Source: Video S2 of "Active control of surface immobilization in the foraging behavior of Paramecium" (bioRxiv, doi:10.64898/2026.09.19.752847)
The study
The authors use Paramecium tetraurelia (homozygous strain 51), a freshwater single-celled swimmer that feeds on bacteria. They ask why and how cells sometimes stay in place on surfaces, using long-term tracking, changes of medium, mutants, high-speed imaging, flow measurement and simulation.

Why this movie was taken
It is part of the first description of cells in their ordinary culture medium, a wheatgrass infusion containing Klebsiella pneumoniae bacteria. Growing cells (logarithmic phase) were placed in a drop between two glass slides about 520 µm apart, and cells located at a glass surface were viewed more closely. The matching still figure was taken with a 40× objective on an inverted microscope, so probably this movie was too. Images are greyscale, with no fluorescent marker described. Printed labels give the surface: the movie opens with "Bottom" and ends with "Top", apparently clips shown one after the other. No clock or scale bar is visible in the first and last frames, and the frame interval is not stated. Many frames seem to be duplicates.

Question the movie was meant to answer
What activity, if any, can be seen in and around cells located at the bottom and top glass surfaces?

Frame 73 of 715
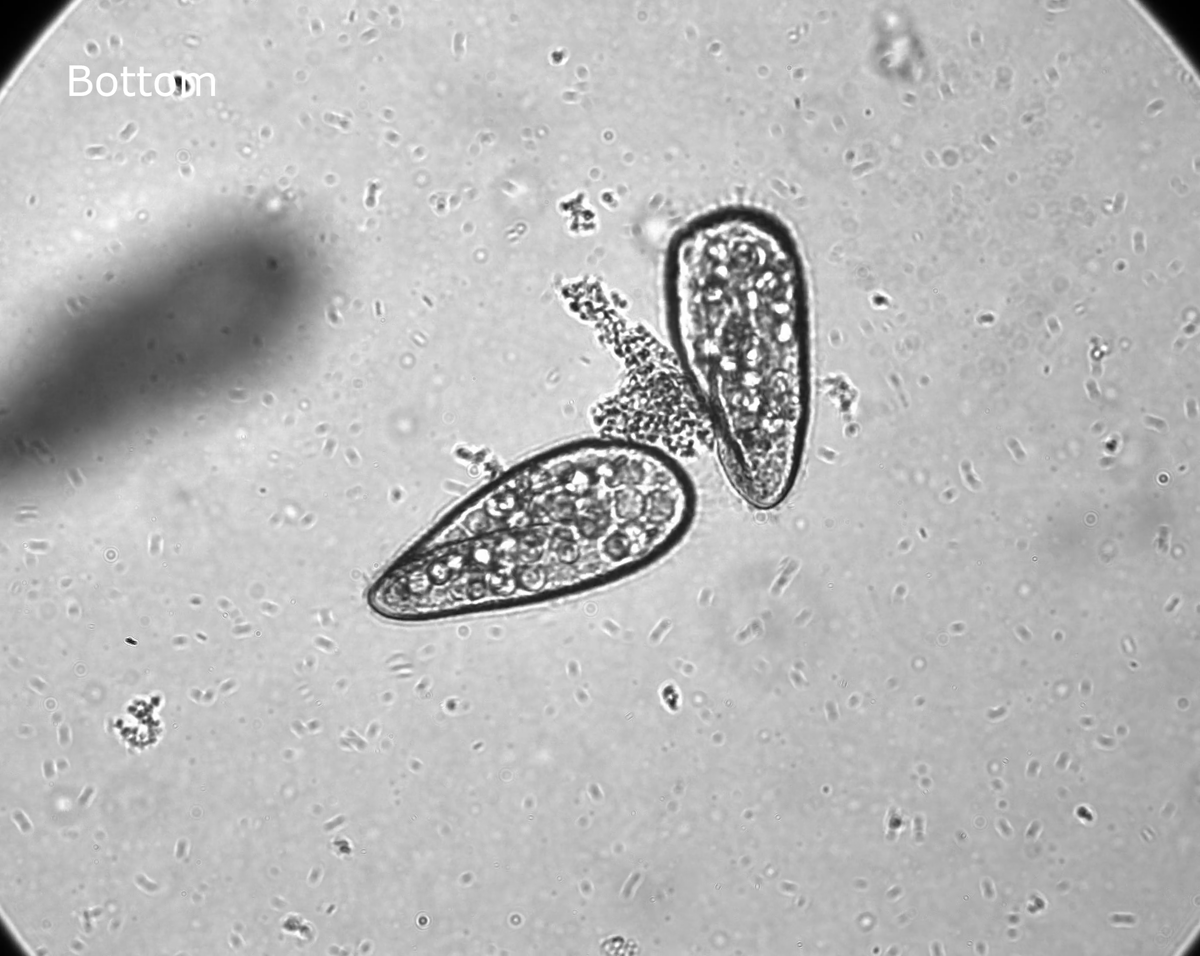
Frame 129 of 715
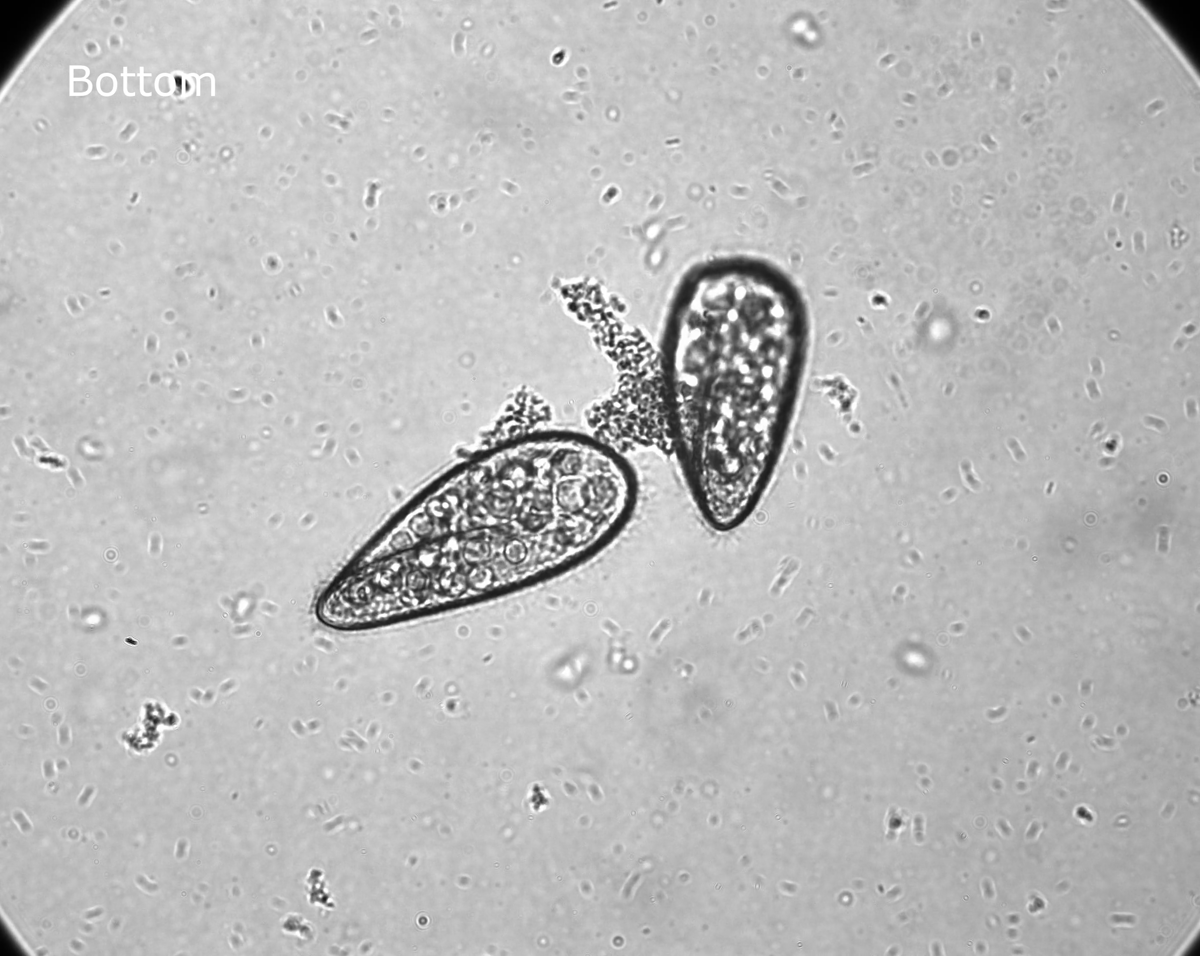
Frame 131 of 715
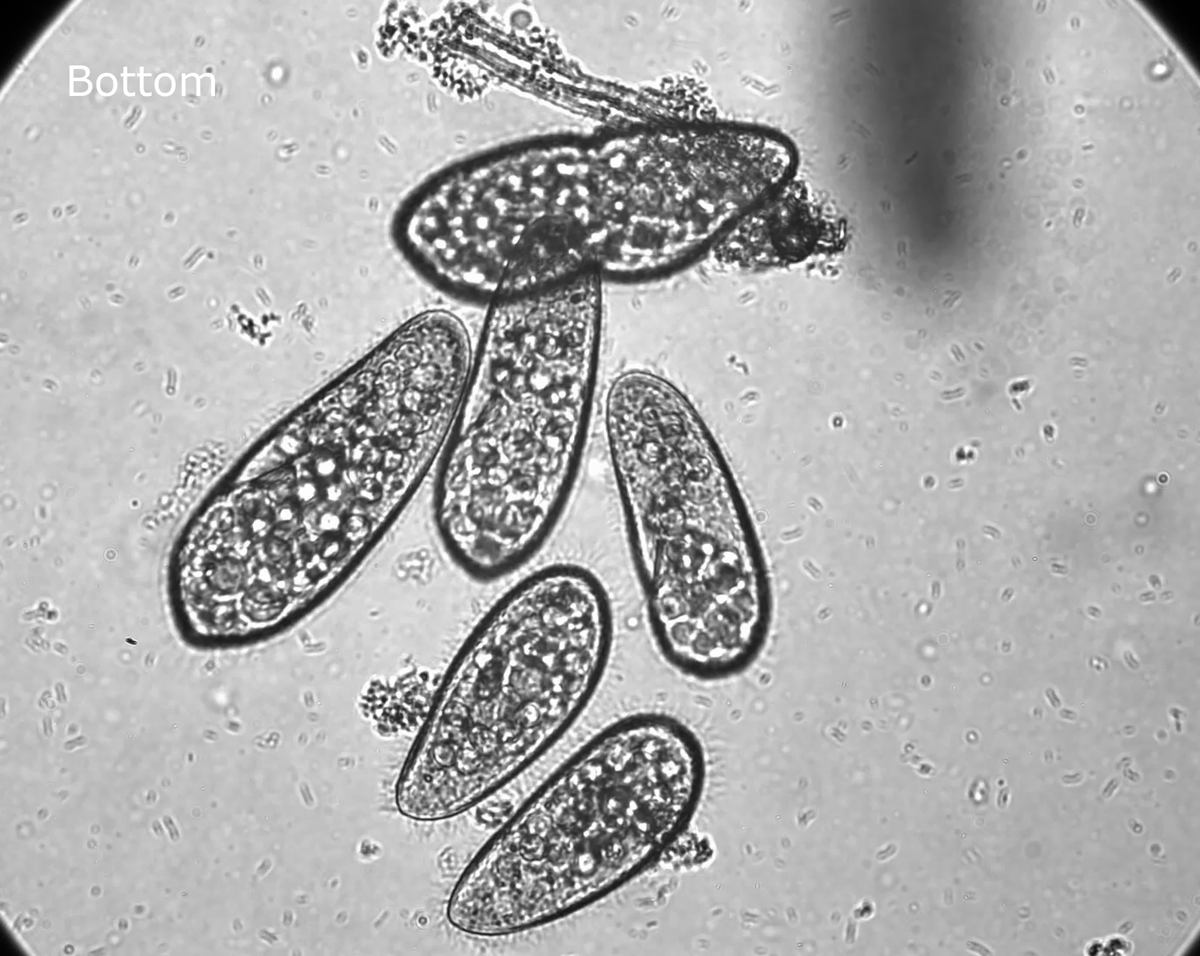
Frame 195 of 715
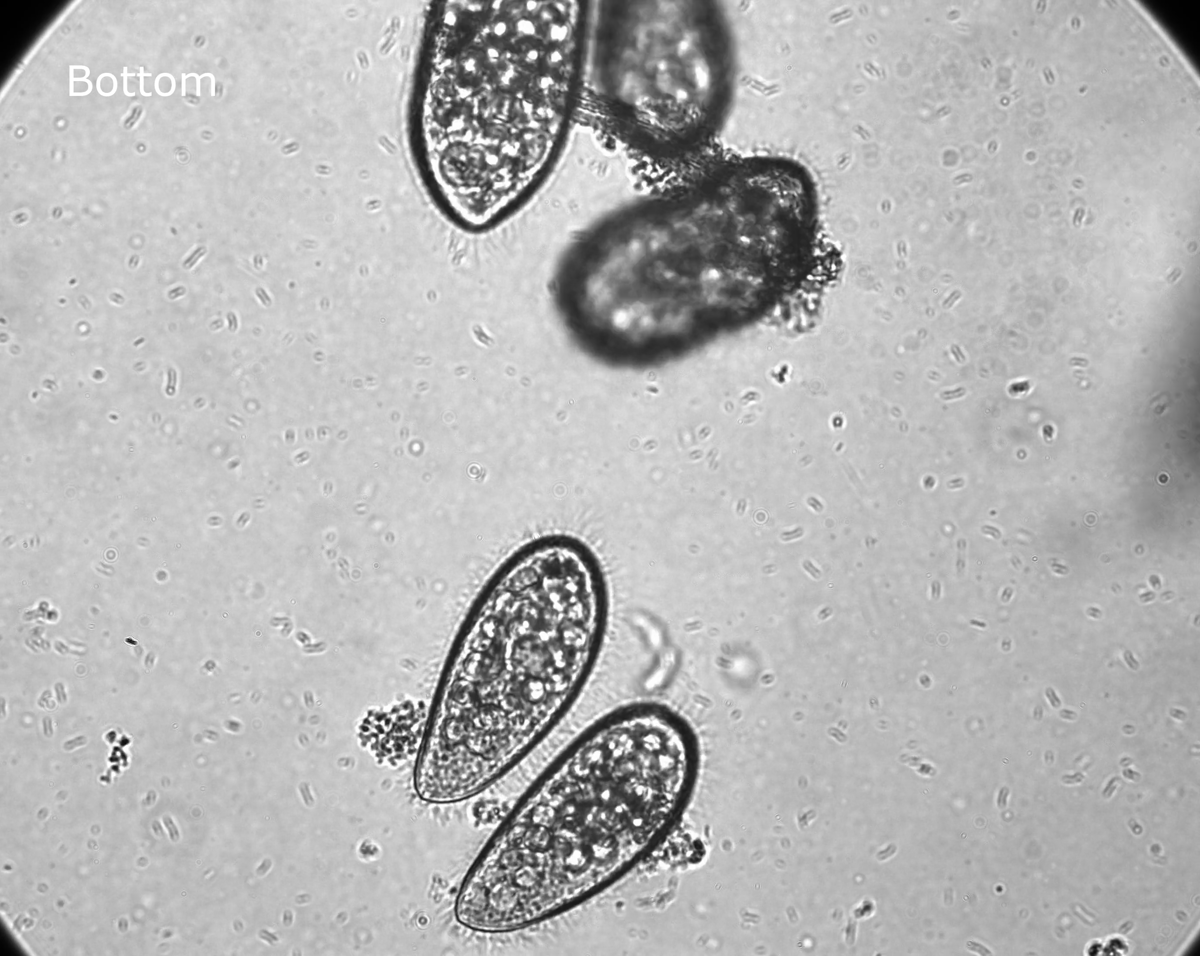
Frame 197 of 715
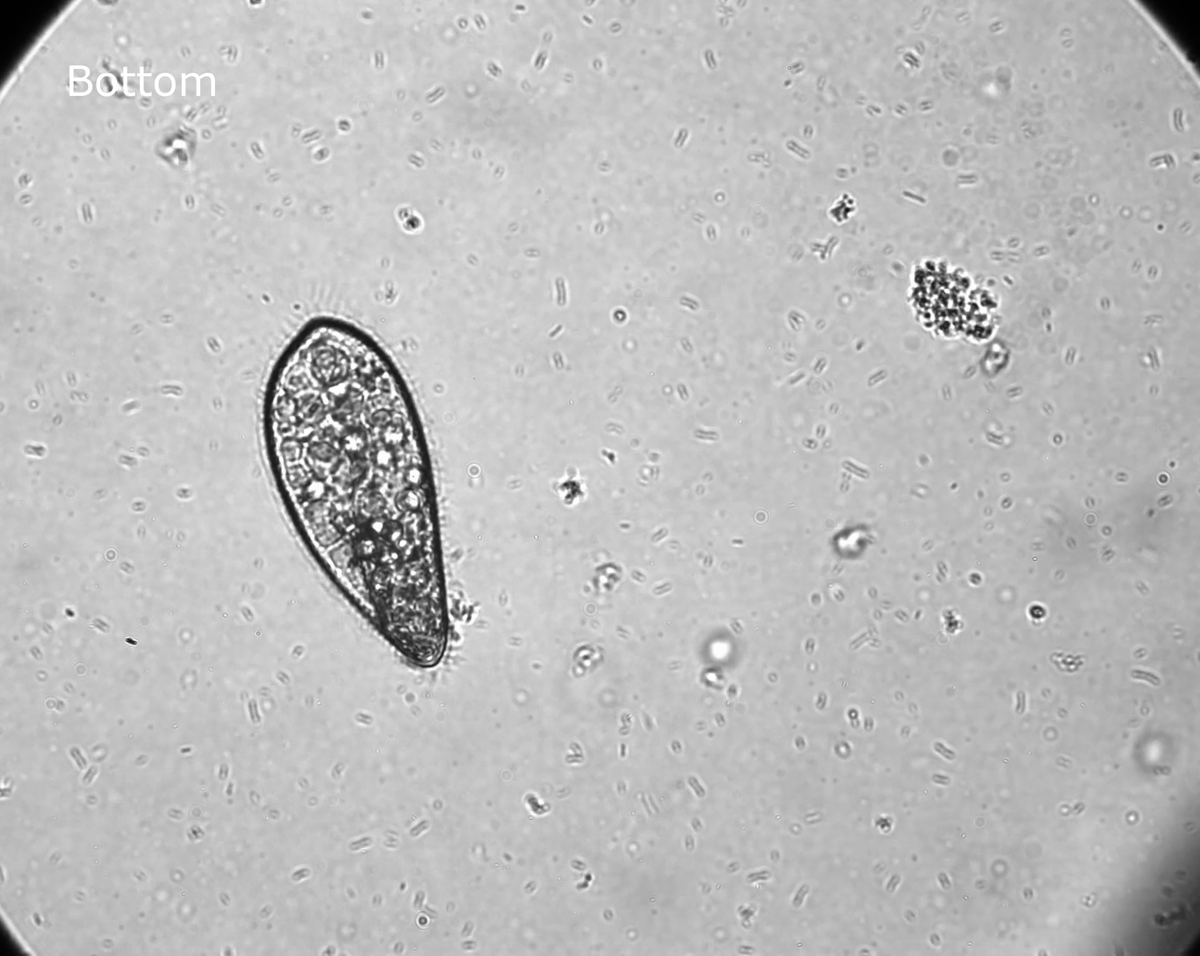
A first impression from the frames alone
Held cells lift the posterior and stand nose-down about a restrained front. Seen: the cell at the strand keeps its front near the clump while its outline shortens strongly and its rear swings and blurs; the earlier cell also shortens and its posterior loses focus. Several bottom residents have a crisp, thin anterior outline and a thick, defocused posterior one (73, 409, 457). Inference: restraint is concentrated near the anterior, and tilt is part of the holding posture. A nose-down tilt could direct thrust into the wall and hold a cell on floor or ceiling without strong glue. The cell at the strand may simply be caught on debris.

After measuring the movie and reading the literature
Two cells tip up; eight hold steady
Of ten Paramecium cells on the bottom glass whose length could be followed, two beside debris tipped their rear ends up while their front ends stayed low, and the other eight kept the same outline length, so tipping up is not shown to be how the cells hold on.

The decisive test, a focal stack or side view of these cells, does not exist for this movie, so tilt is inferred from outline length and blur, and neither contact nor thrust was tested.

A Paramecium stopped on glass might hold on by standing on its nose and pushing. Of ten bottom cells with a usable length series, two pitch and eight do not.

The clump cell (67-129) goes from 263 to 305 to 272 px while its width stays at 137-141 px and its rear outline thickens from about 15 to 18.5 px: about 27-30 degrees if rigid and flat at its longest. Its front travels, so it is not a fixed pivot. The strand cell (131-195) shortens from about 406 to 252 px and its rear edge blurs from about 5 to 9-13 px, its front much less. Control cells in the same frames stay within about 2%, which rules out focus drift.

The eight others also stay within about 2%. This shows that a large change of tilt is not needed to stay put; it does not exclude a fixed tilt, or changes below about 11 degrees from flat. Thick rear outlines do not show tilt either: a steady cell has a 19.5 px band, as thick as the pitched clump cell. In the paper's stack a cell on its right flank, 6 µm from glass over about three quarters of its length, has the same look, and its displayed simulations use 5 degrees. Against a flat reading, the rear is strongly defocused in the last S6 clip and two of three S8 clips, and the paper's stack was made in another medium at lower magnification.

The cause of the two lifts is unknown. In the strand clip one neighbour lies under the cell from the start and another reaches under its lifted end, but the rear stays up after they separate, and no neighbour slides under the clump cell. Several steady cells also touch debris, so debris is not sufficient. Opposed outline steps near mid-length leave early fission of the strand cell possible but unproven.

Sampled frames of S6, S8 and S10 show no progressive lifting by eye.

A slight nose-down posture at a wall is known: sliding P. caudatum sit at 8.9 degrees (PMC6284593). The source explains immobility by stopped locomotor cilia. Only the two steep events are left as possibly unreported, and they do not establish a holding mechanism.

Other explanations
A. Tilt holds the cell by thrust into the wall (first reader). For: the front is the better-focused end in both events; sliding P. caudatum pitch slightly nose-down; rear defocus in S6/S8. Against: 8 of 10 cells keep their length; the source finds ciliary contact along most of the body and inhibited locomotor cilia. Thrust was not tested here. About 12%; a small fixed tilt by itself is already known.
B. Focus drift. Against: same-frame control cells and background stay steady. Under 3%.
C. Contraction. Against: clump cell width is constant and rear defocus rises. About 5%; width was not tracked in the strand cell.
D. Roll about the long axis. May accompany the clump event as the groove fades; cannot by itself shorten the outline.
E. Strand cell in early transverse fission. For: outline steps on both sides near mid-length (about 200 of 406 px) in 131-135. Against: the upper step meets the strand, the lower follows the neighbour's edge, the width profile failed and no separation is seen. About 40%. If so, its front/rear identity is uncertain.
F. Start of detachment. For: the clump cell's front band thickens and its front moves. Against: the same cell had lowered again earlier in the clip, and neither cell is seen leaving. About 30%, compatible with (2).

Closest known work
Nearest opened paper: PMC6284593 (keyword passages). P. caudatum sliding on coated glass seen from the side: steady angle 8.9 +/- 0.2 degrees (n=244), explained by ciliary stalling at the wall and nose-down torque. Same: slight nose-down posture with an asymmetric-thrust account. Different: another species, sliding at about 82 µm/s, small angle, clean glass.
Source preprint (opened, no PMC id): stationary P. tetraurelia lying near-flat on the right flank, without sticky cilia or trichocyst anchoring.
PMC8622496 and PMC10206458: search openings only, not opened. Jennings's originals, cited by the source, not read.
What is left as new: only the two steep pitching events beside debris, with no known cause.

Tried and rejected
Focus drift: rejected by same-frame controls. Rear-band thickness as a tilt gauge: rejected, since a steady cell matches the pitched one. Strand-cell width profile: failed through overlaps, so fission is unsettled. Front-tip column of the strand cell: contaminated by the clump in several rows. Front-band readings failed in most cells of a check. For the clip-327 cell, a hand-placed length of 317 px at frame 389 disagrees with 331-336 by segmentation up to 383; the front mark at 389 was misplaced (edge found 26 px away), so it is not used, but that cell's last frames are unmeasured and it was moving by 375-383. Segments near the image top in 171-195 (306 -> 209 px) are truncated neighbours, not used. A moving neighbour in the strand clip also goes out of focus by 195, so lifting there is not confined to the strand cell. Segmentation in 457-519 failed. Tilt in S6/S8/S10 was not measured.

